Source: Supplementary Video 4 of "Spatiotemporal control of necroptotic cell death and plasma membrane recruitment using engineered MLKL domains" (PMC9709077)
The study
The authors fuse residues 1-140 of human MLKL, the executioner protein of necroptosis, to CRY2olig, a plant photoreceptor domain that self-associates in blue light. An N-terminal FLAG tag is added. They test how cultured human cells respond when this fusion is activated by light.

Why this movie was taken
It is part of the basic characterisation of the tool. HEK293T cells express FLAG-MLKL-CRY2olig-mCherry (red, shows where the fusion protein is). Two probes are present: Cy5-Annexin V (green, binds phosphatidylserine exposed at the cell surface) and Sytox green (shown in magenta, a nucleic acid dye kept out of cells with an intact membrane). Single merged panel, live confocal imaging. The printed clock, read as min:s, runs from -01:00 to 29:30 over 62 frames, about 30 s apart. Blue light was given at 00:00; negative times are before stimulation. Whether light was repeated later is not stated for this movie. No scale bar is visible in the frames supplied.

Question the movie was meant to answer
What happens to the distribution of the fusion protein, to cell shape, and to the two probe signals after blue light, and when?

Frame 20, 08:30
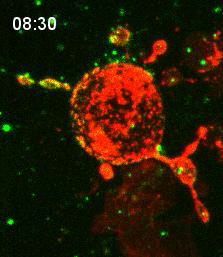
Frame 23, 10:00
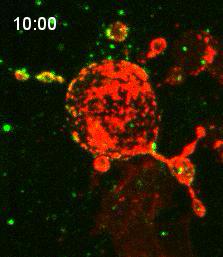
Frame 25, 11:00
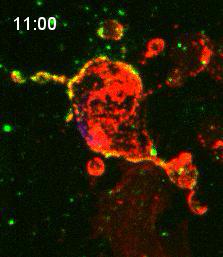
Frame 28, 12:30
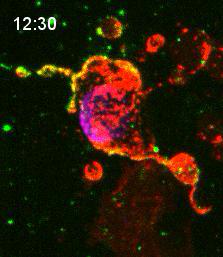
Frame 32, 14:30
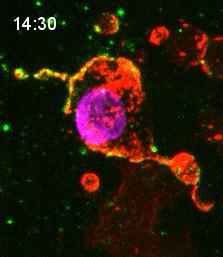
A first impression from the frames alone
Fusion-coated remnants differ sharply in Annexin V: some label strongly, others stay essentially unlabelled for about 20 minutes. Frames: the left process fragments carry strong Annexin V throughout, and the rounded upper-left body is also labelled. The lower bead and upper-right bulb have bright mCherry rims but little or no Annexin V to 29:30. Established: Annexin V needs accessible phosphatidylserine and calcium. Inference: fusion coating alone does not appear sufficient to expose phosphatidylserine. Exposure may need a scramblase, local calcium, ATP, or a breach that only some remnants had before separating. It also fits the early labelling of the left process while other processes stayed unlabelled. Saturated mCherry could hide weak Annexin V in the merge.

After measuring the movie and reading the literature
Some MLKL-coated cell fragments barely bind Annexin V
In one cell killed with a light-activated MLKL fusion, two of five coated pieces were strongly marked for exposed phosphatidylserine, one was intermediate, and two stayed close to the signal expected from colour spill for about 20 minutes; the difference was already there while the arms were attached.

MLKL kills by gathering at the plasma membrane, and dying cells expose phosphatidylserine, which Annexin V detects. If gathered MLKL were enough, every MLKL-coated piece of a cell should bind Annexin V. In the one cell of this movie, 2 of 5 pieces bind it strongly, 1 is intermediate and 2 bind little.

The limits come first. The cause was not testable: there are no raw channels, calcium signal or leak test per fragment, and no other movie is described as carrying Annexin V. The Methods say the dyes were removed before imaging. Total green over the body rose only about 10% at rupture and then fell, so a limited supply of probe remains possible.

What is seen is robust. At 11:00 the left fragments have Annexin V 113 with fusion 148; the lower bead has 24 with 178 and the upper-right bulb 19 with 168. At matched fusion brightness of 160-200 the values are 136, 25 and 21. Clusters inside the intact cell, a guide to colour spill, account for most of the weak signal. After correction, left fragments fall from about 100 to 61, the separated lower bead keeps 4-10 and the bulb 0-12. 'Little' is justified; 'none' is not.

The addition is timing. With one threshold for all arms, the left and upper-left arms gain Annexin V from 02:30-03:00 while attached; the lower and upper-right arms do not. At 04:30 the left, upper-left and lower arms have equal fusion (88, 88, 90) but Annexin V of 36, 31 and 4. So fusion brightness does not set labelling here. My earlier idea that labelled arms carried less fusion failed this test except against the upper-right arm. Nuclear Sytox entry came only at about 11:00, so gross rupture did not start the difference. Why two arms led is untested: local calcium entry, scrambling or a small leak would each fit. Higher blue in left fragments, which might have suggested dye entry, was already present before nuclear Sytox and is spill.

The paper treats Annexin V at whole-cell level. Its Fig. 2I shows, without comment, a fusion-bright arm with little Annexin V; Fig. 3A shows the opposite, strongly labelled beads. PMC7305196 already states that necroptotic protrusions differ in Annexin V intensity, with Annexin V sites near phospho-MLKL hotspots. Uneven labelling is thus known. What remains is a single-cell case of MLKL-bright, Annexin-poor remnants whose state was set before they separated.

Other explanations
1. Colour spill or saturation hides equal labelling: about 5%. For: weak green on the poor pieces follows red and peaks at about the same radius. Against: 5-6.5 fold at matched red.
2. Probe limitation contributes: about 35%. For: Methods say dyes were removed and cells washed before imaging; unmasked green over the body region rose only from 233,557 to 260,970 between frames 24 and 26 and then fell to 209,596 by frame 32; left signal fades. Against: a masked, spill-corrected rim sum rose from about 94,000 to 132,000 between frames 22 and 26, but folding of labelled membrane may explain it. It would not by itself explain which arms labelled first.
3. Positive pieces slightly leaky, with Annexin V reaching the inner leaflet; poor pieces sealed: about 25%, compatible with the main reading. For: body rim brightens at rupture. Against: lumen red does not separate the classes; labelling precedes nuclear Sytox. Higher blue in left fragments is not evidence: it was already 21-24 before nuclear Sytox entry and green particles also show 28-34, so it is spill.
4. Focus or folding: about 10%. Maximum projection argues against focus; thin folded chains could concentrate signal.
5. Voltage changes Annexin V affinity (PMC2653547): about 10%, untested.
These overlap and do not sum to one.

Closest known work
PMC7305196 (opened, passages): nearest. In necroptotic HT29 cells Annexin V sites are local, grow, and lie near phospho-MLKL hotspots; protrusions are stated to be heterogeneous in size, shape, Annexin V intensity and whether shed or retained. Same: uneven Annexin V among protrusions. Different and left as new: MLKL fusion and Annexin V followed together, piece by piece, in one cell, with 2 MLKL-bright pieces poorly labelled and the difference traced to before separation.
PMC5501695 (opened, passages): necroptotic bodies with exposed phosphatidylserine and pMLKL; population assays.
PMC6819419 (opened, passages): reviews Annexin V-positive bubbles and hypothesised calcium, TMEM16F or direct MLKL routes.
PMC6551822 (opened, passages): commentary on the same.
PMC2653547 (opened, passages): voltage alters Annexin V binding.
PMC6214901 (not opened, abstract opening only): phosphatidylserine exposure can be decoupled from axon degeneration.

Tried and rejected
Colour spill as the whole cause: rejected for the contrast, but it accounts for most of the weak signal on the poor pieces. Pre-light frames as spill control: unusable, green is absent from the whole field in frames 1-3, so Annexin V was not acquired or not displayed then. 'Labelled arms carry less fusion': rejected for the lower arm once one red threshold was used; the earlier measure used different thresholds. Blue in left fragments as a sign of dye entry: rejected, present before nuclear Sytox. Rim brightening as proof that probe was still free: weakened, the unmasked sum rose only about 10%. Lumen red did not separate sealed from leaky pieces. Late readings of the upper-left remnant were discarded because its mask collapsed. Literature searches (titles and abstracts only) found no piece-by-piece pairing of MLKL and Annexin V.

